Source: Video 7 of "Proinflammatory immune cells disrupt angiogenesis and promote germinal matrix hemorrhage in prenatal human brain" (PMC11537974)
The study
The authors examine how immune cells of the prenatal human brain interact with growing blood vessels, using human tissue, mice and cell culture, and how this relates to germinal matrix hemorrhage in preterm infants.

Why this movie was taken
It is part of a Matrigel assay in which human umbilical vein endothelial cells (HUVEC, 20,000 per well of a 96-well plate) are filmed alone or with 10,000 or 20,000 cells sorted from prenatal human brain. Sorted cells are CD45+ (immune) or CD45− (non-immune, used as controls). From the order in the text, this is probably HUVEC with CD45− cells from gestational weeks 14–19, but the file is not labelled; it could be HUVEC with CD45+ cells of the same age. Label-free grey images from an Incucyte S3, 4× objective; no colour marker is seen in the frames provided. Single panel, 4.34 × 3.25 mm, scale bar 1.00 mm. The clock runs from 0d 0h 0m to 1d 13h 50m, about 10 min per frame.

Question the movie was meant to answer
Do the HUVEC form branches in this co-culture, and how do any branches change over time?

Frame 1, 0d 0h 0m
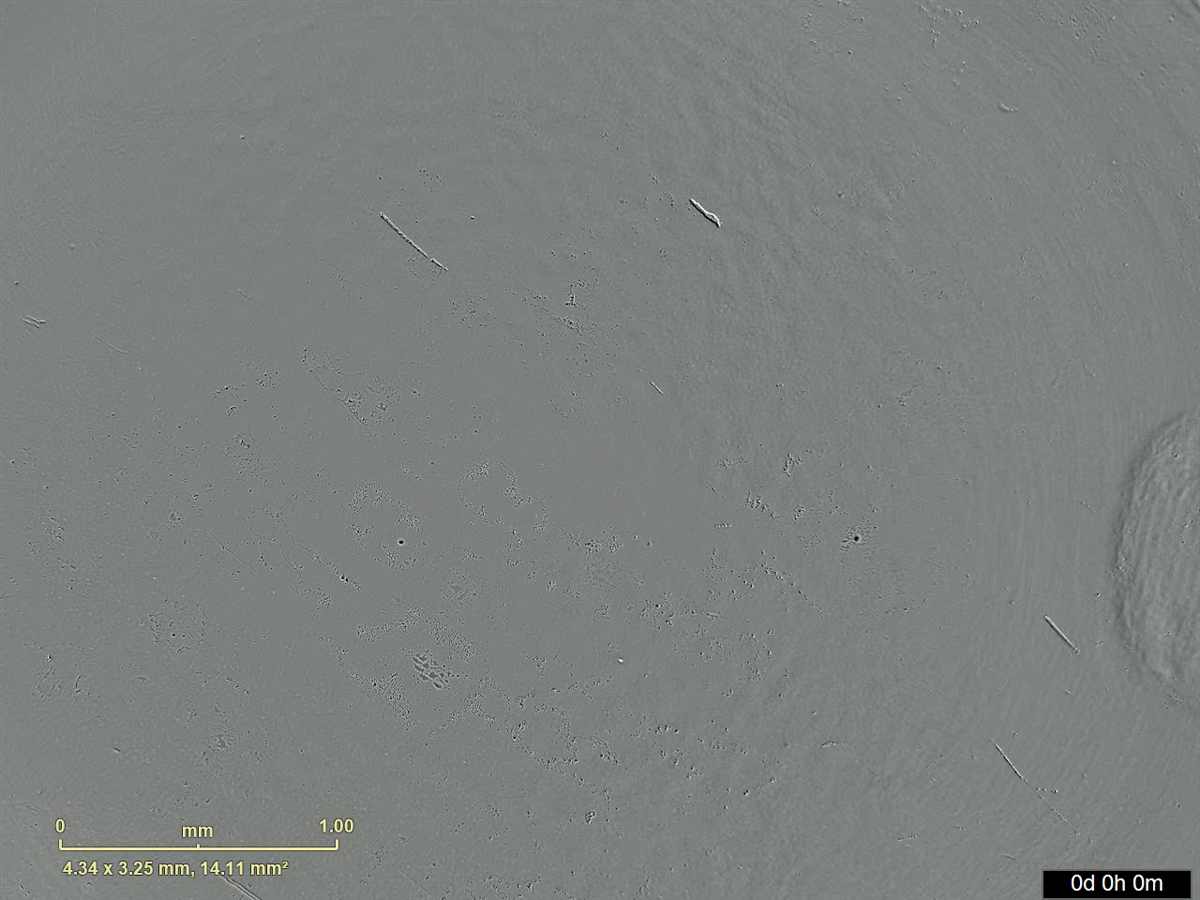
HUVEC, endothelial cells from umbilical vein, have been plated on Matrigel, a laminin- and collagen IV-rich basement membrane gel, with cells sorted from prenatal human brain, probably the CD45− non-immune fraction. In other Matrigel work, endothelial cells attach through integrins within an hour or so, spread, pull on the gel and migrate toward one another along the strained matrix. They then join through VE-cadherin contacts into cords that enclose open meshes, usually within several hours, and these networks often regress within a day or two. The assay asks whether the partner cells, through secreted factors or contact, change how many branches form and how long they last. If these are the CD45− controls, they show what added brain cells do without immune input.

At time zero there is no network: no cords, junctions or elongated cells joined end to end. At this seeding density thousands of HUVEC should lie over this area, yet I can resolve only scattered specks and small granular patches, too fine to call spread cells. Most cells are probably still rounded, settling or outside the focal plane. The isolated straight rods are more likely fibres or scratches than sprouts, and without labels the two populations cannot be told apart.

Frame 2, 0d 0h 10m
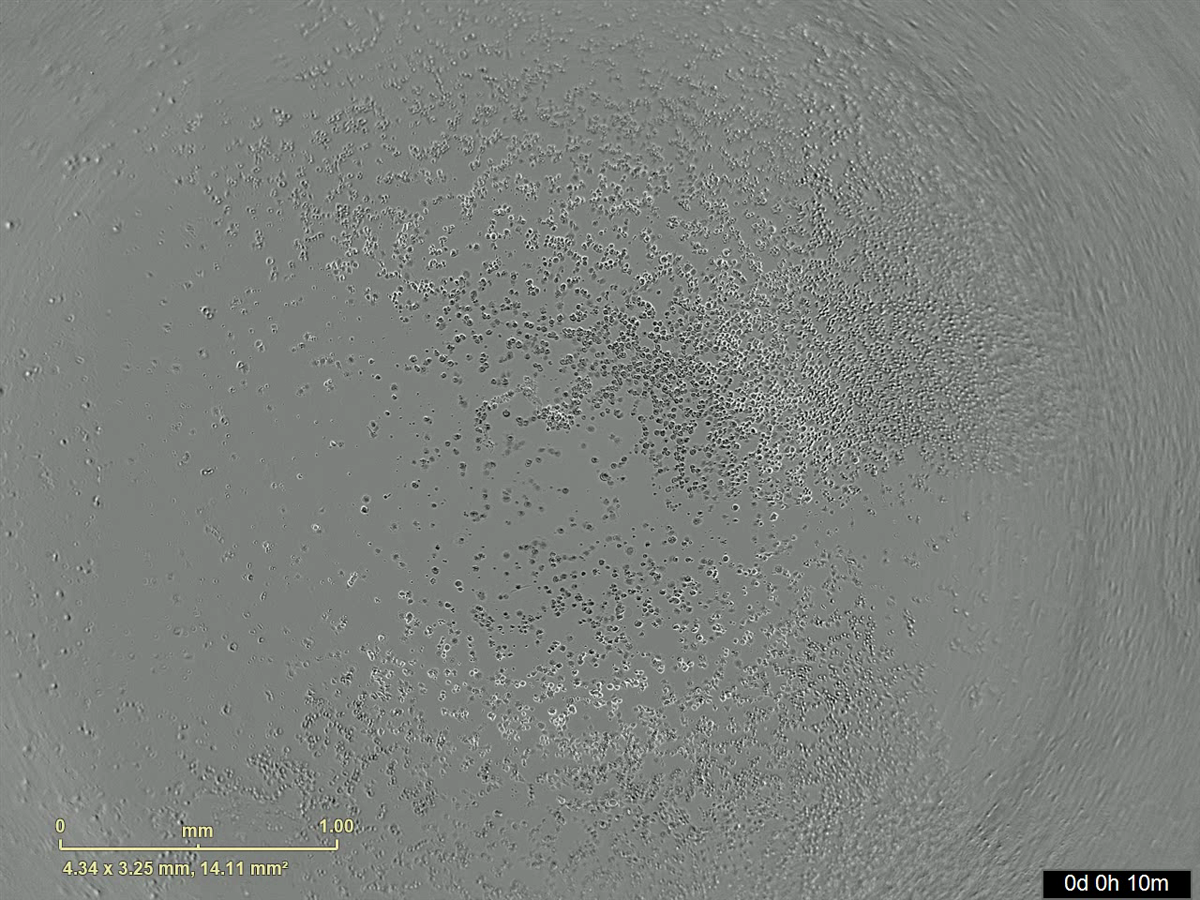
The HUVEC and their partner cells now lie on the Matrigel as thousands of rounded bodies, single or in small clumps, at the stage before spreading. Ten minutes is too short for them to have grown or migrated in. The rods and granular patches vanished as the cells appeared, so the focus probably moved from the plate bottom up to the gel surface, though some cells may also have just settled. Those specks and rods were therefore probably marks or debris on the plastic, not cells.

No cell is clearly elongated and no cords join them, so integrin attachment, if begun, has not yet reshaped them. Touching clumps probably reflect how they settled. Larger bodies mix with smaller ones, which may be brain cells or debris. Cells crowd on one side and are sparse on the other. Because endothelial cells link up by pulling on shared matrix, cords will probably form more readily where neighbours are close, with gaps where they are few.

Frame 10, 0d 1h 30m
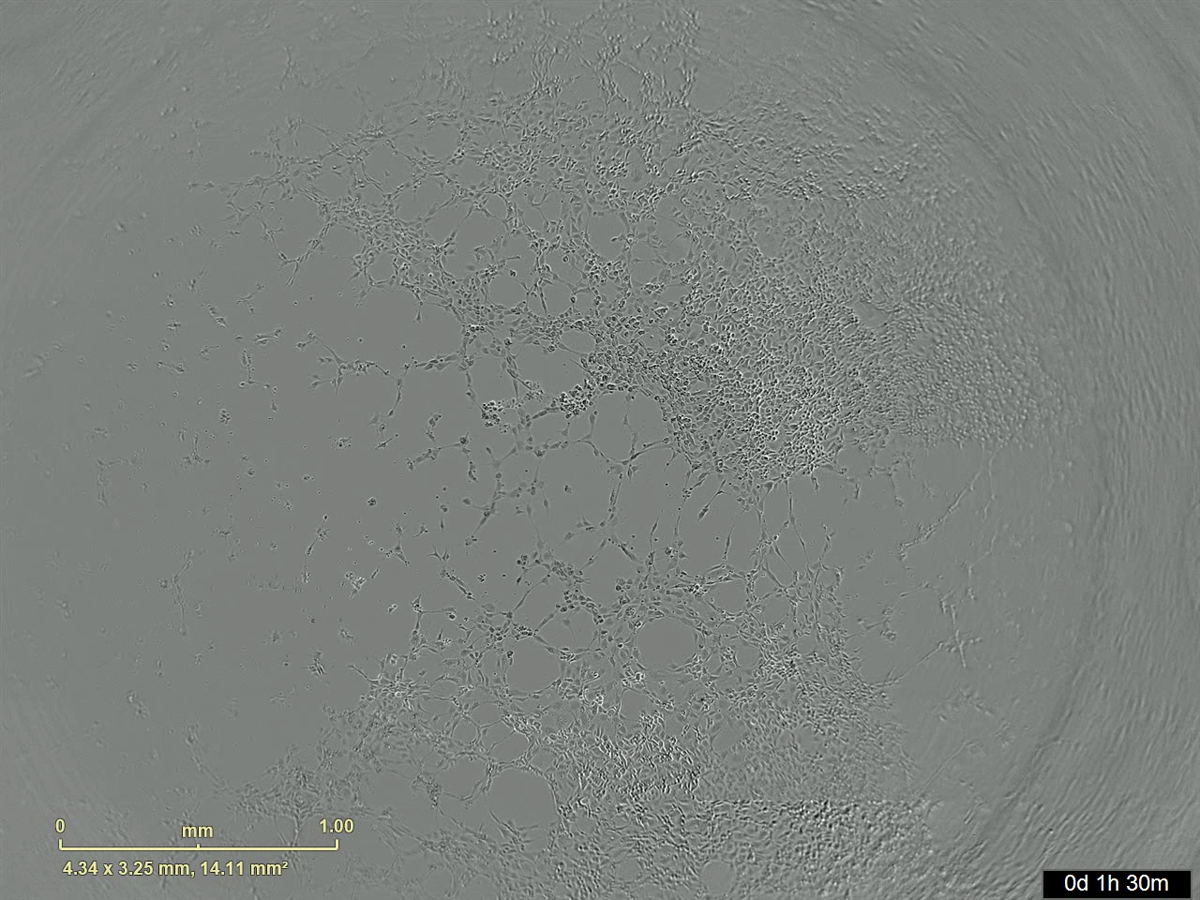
The endothelial cells have attached to the Matrigel and are pulling themselves into a first network. Cells stay round through 20 minutes, some lengthen by 40, short chains outline gaps by 50 to 60, and by 1h 30m spindle-shaped cells joined end to end enclose many open meshes. This is too fast for division, so existing cells must be rearranging. Probably integrin adhesion and actomyosin traction strain the gel, guiding cells toward neighbours, with VE-cadherin contacts beginning to hold the chains together. Elongated cells also reach from the edge of the dense patch into the gap beside it, and some bridge toward cells across it.

My earlier density prediction needs refining: meshes form best at intermediate spacing, while the most crowded cells remain a packed sheet and those on the sparse side elongate but stay mostly isolated. Rounded cells persist in clumps along the cords; they could be brain cells or HUVEC that have not spread. Early branching alone does not show what the partner cells contribute.

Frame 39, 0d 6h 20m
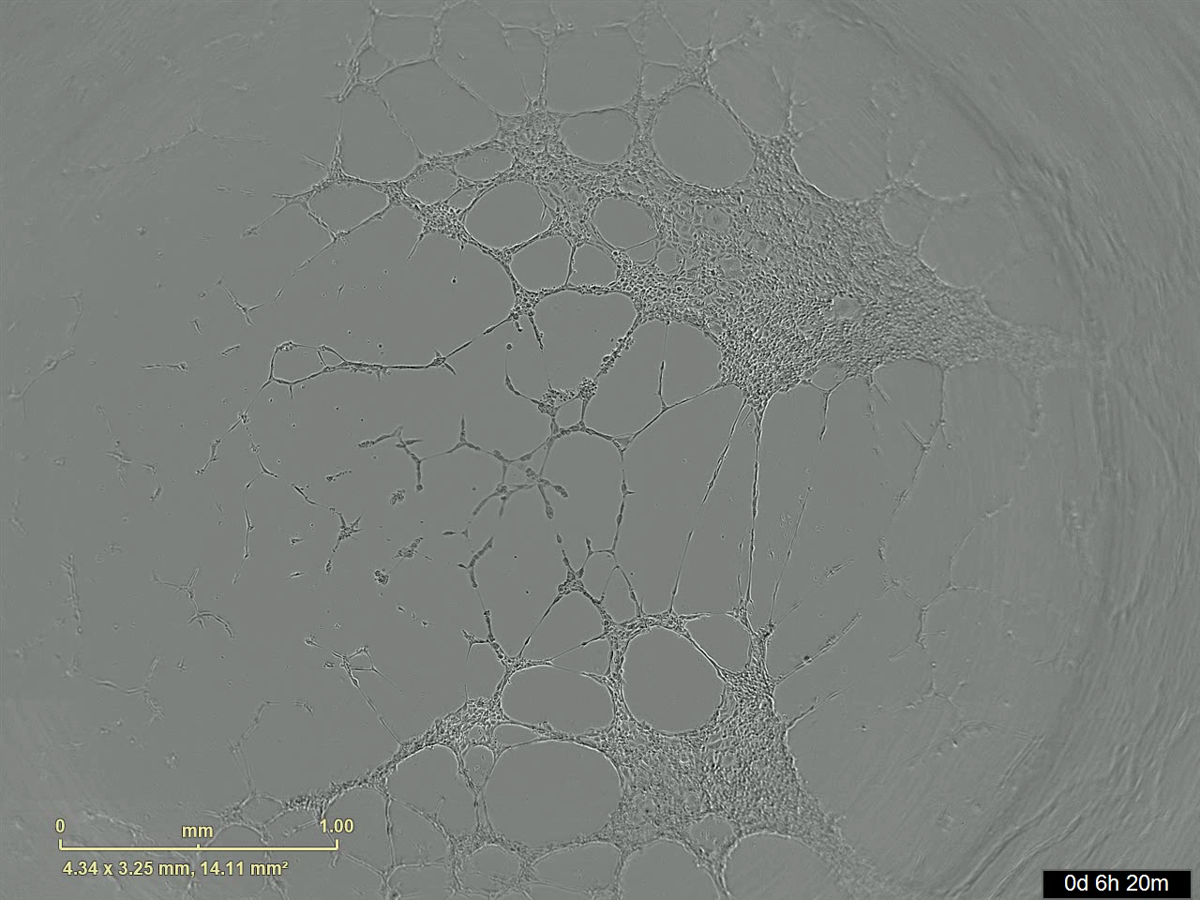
The endothelial cells now pull their early mesh into a coarser, tighter network. Small meshes have merged into fewer, larger ones and loose chains have become compact cords, with the main frame set by about 4 h and mainly tightening after that. My earlier picture of the crowded cells as a packed sheet was incomplete: they also contract, drawing in their margins and opening round holes, one of which widens from roughly 0.2 to 0.37 mm. Their smooth, concave edges suggest actomyosin tension carried across cell-cell junctions and resisted by matrix anchors.

Cells that reached into the gap between the dense patches already connect the two by about 2 h, as a loose column with thinner strands beside it. That column becomes the main bridge: one neighbouring strand zips into it between about 4 h and 5h 20m, and it thins and straightens, suggesting it is under load. In the sparser centre, some links formed by 4 h have since parted, leaving stubby stars and short branches, probably because too few cells hold them against the pull. So branches form, but pruning has begun. Whether partner cells influence this cannot be told here.

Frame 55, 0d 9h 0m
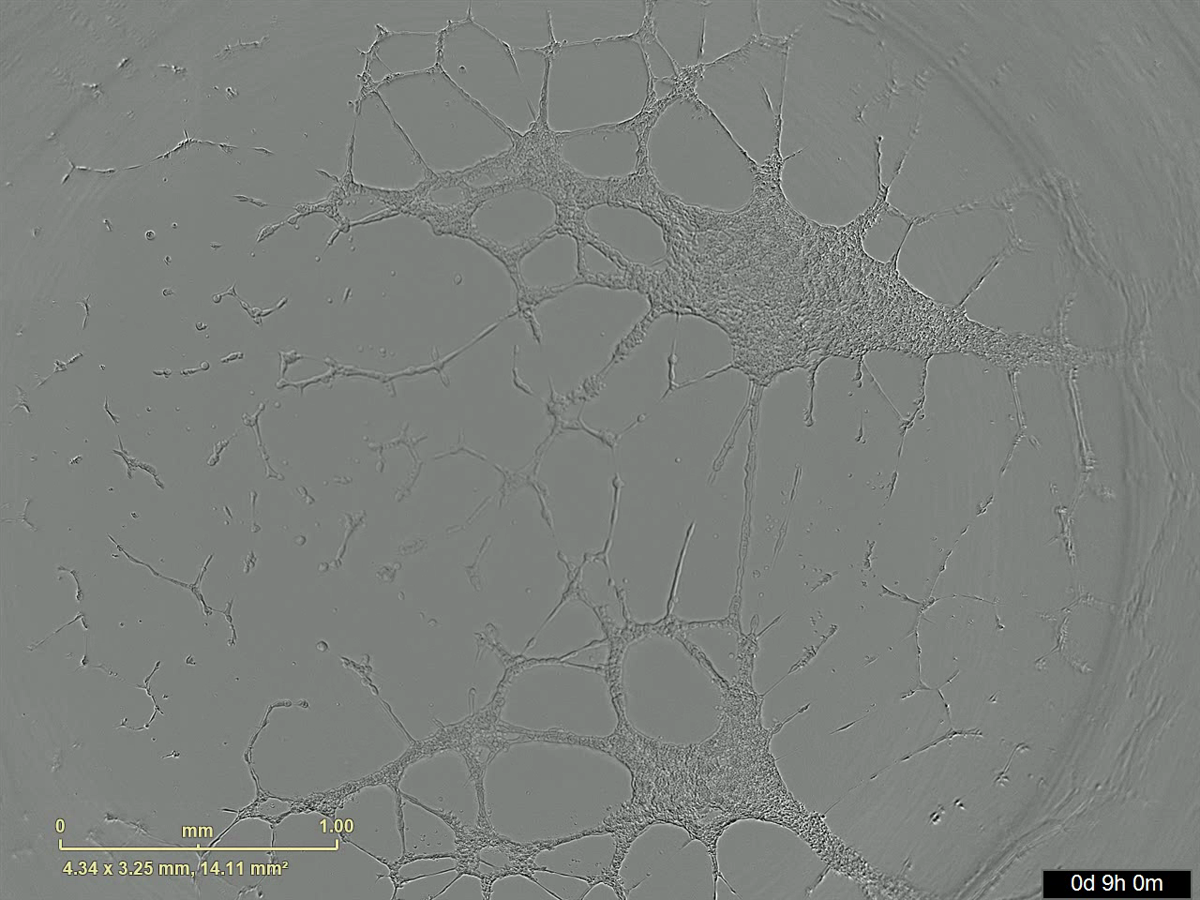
The endothelial network is slowly consolidating: crowded HUVEC keep pulling inward while lightly populated connections give way. The main layout survives, supporting the view that it was largely set by about 4 h. The upper dense patch narrows as its outer margin draws in and small pores inside it close, while larger meshes beside it stay open or widen a little. This fits continued actomyosin contraction across joined cells, probably with cells also moving into the patch.

Between the two patches, the strand beside the main bridge has parted, leaving a stub on each side, while the main bridge still spans the gap. Some central links also open. The long side chain stays tied to the upper network by a thin cord, and the small loop at its free end is closing toward a single cord. Probably tension exceeds what a few junctions or matrix anchors can hold, so weak links retract; cell death is possible but not resolved. Cells that look newly present near the well edge mainly reflect a focus change, so they are not evidence of new branching.

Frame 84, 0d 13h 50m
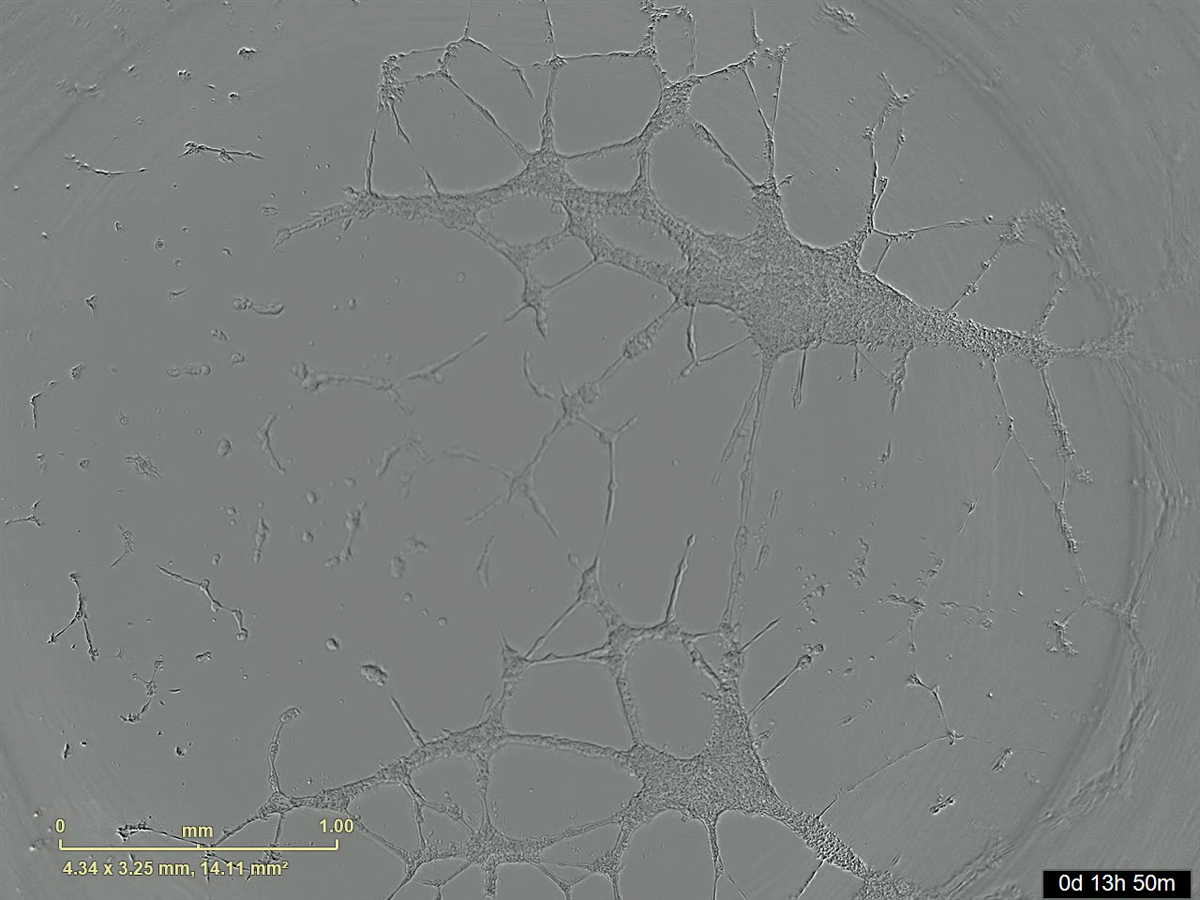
The endothelial network is still contracting and pruning, with its main frame intact. HUVEC in the upper dense patch draw both long margins inward, so the patch becomes a thick, tapering band. The oval pores at its left end flatten and one small pore closes; the narrow loop on its right flank becomes a slit. In the lower network, a pair of near-parallel cords merges into one. This gradual change fits sustained actomyosin tension and cell movement into cords, rather than growth.

Weak links fail in the same hours. One strand in an upper mesh parts, leaving opposing stubs, and isolated chains on both sides break into short pieces or beaded clumps, probably as cells lose anchorage and round up; death is possible. Yet the main bridge still spans the gap, and a parted link can be remade. The central strand between the cell cluster and the lower network parts near its lower end, with a clear gap by 12h 10m, and is joined again by a thin thread by about 13h 30m. Elsewhere, endothelial pairs on gels of intermediate stiffness also attach and detach repeatedly (PMC4133044). Partner-cell effects remain unresolved.

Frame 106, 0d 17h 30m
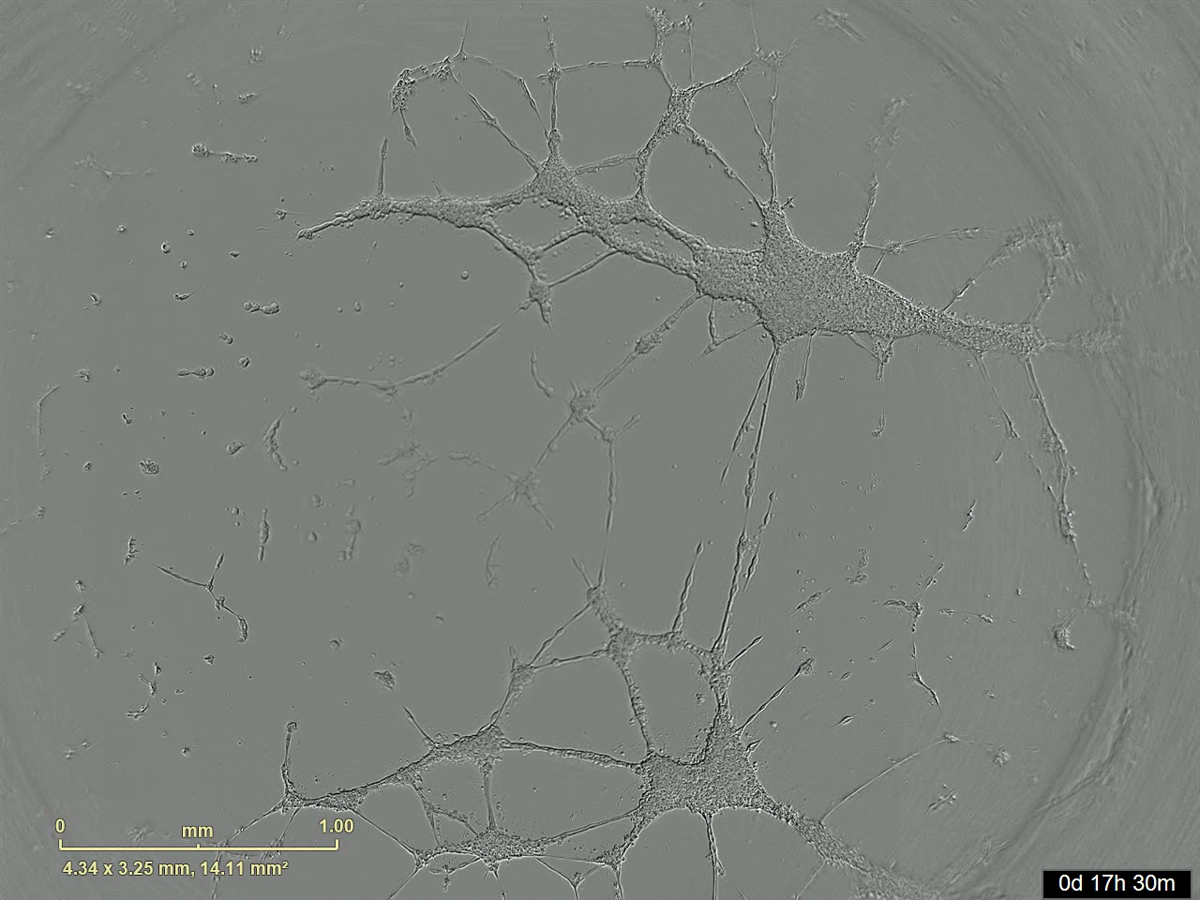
The endothelial network keeps condensing slowly, its larger cords outlasting the finer links. In the upper dense patch, HUVEC pull the left-end pores narrower, one almost to a slit, and draw side spurs back into the body. The paired strands above its right flank become one and their base is drawn toward the patch. In the lower network, a small pore beside the foot of the main bridge closes into a single cord. This gradual zippering fits junction-transmitted actomyosin tension with continued cell movement inward.

Thin links still fail: the far-left side of an upper mesh opens, and one of two converging strands on the right parts while its partner holds. The long side chain also loses its visible link to the upper network at about 15h 40m; the cell on the patch side draws back into a round knob while the chain's end stays put. The main bridge stays taut and intact, perhaps because it has stronger anchors, and the central strand keeps its thin link to the lower network. Remodelling continues at 17.5 h without wholesale collapse; this alone cannot show partner-cell support.

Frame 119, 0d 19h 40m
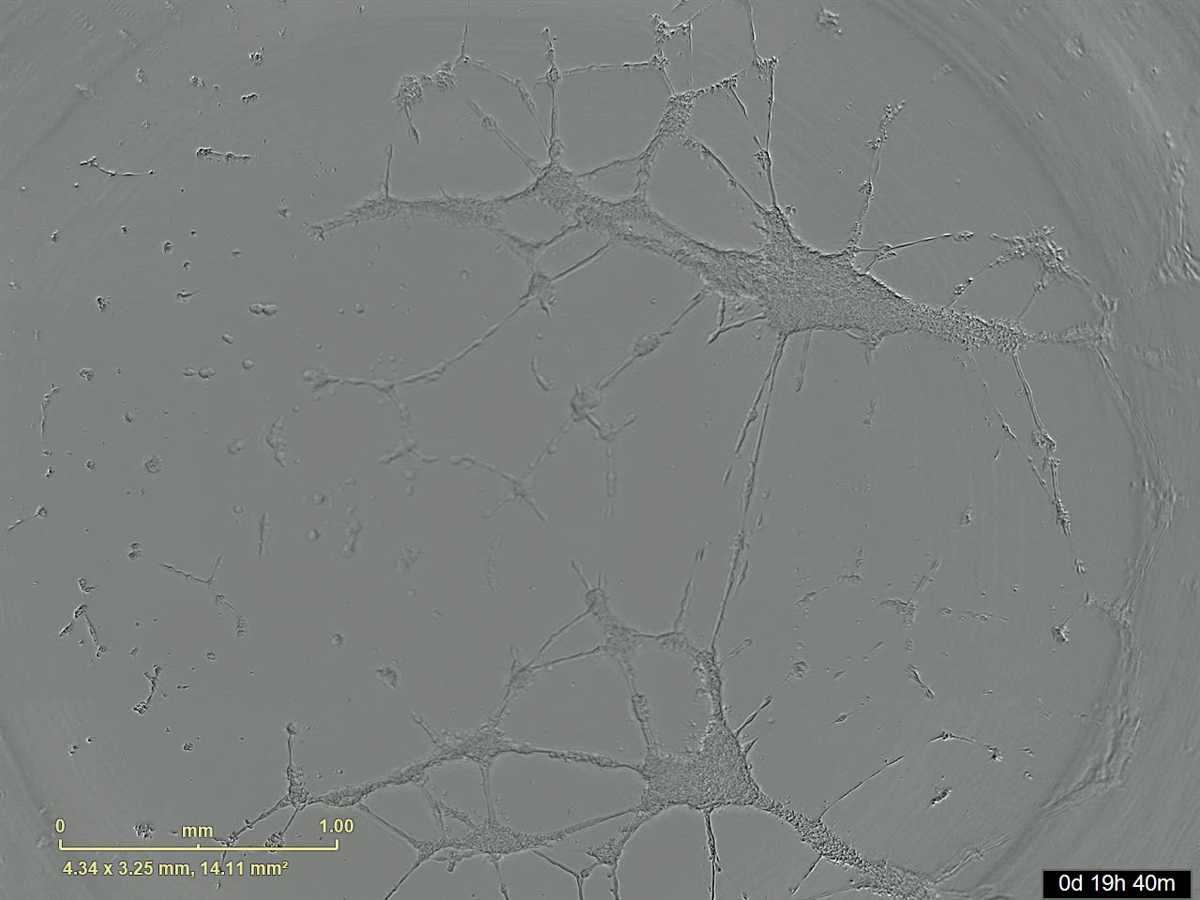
The endothelial network keeps condensing its trunks while thin links break and some are remade. Beside the tapering end of the upper dense patch, a thin side strand is parted from the cell cluster near the well edge by about 18 h, leaving a gap. The long strand on the right of the lower network also splits, and a nearby spur loses roughly half its length, leaving a clump of cells behind. One upper-mesh strand appears to separate from its outer node. These local breaks fit tension exceeding weak junctions or matrix anchors; cell death could contribute but is not resolved.

The narrow slit on the upper patch's right flank zips shut, small spurs draw in, and the main bridge's side strand lies closer against it, still spanning the gap. The central strand's thin lower link, still present at 17.5 h, gives way after about 18h 30m, leaving its end free. Against this, HUVEC bridge two earlier gaps with fine threads: the side chain is tied to its node again by about 18 h, and the broken one of the two converging strands is continuous again by about 18h 30m. Reconnection is therefore real but local, and no burst of new branching accompanies it.

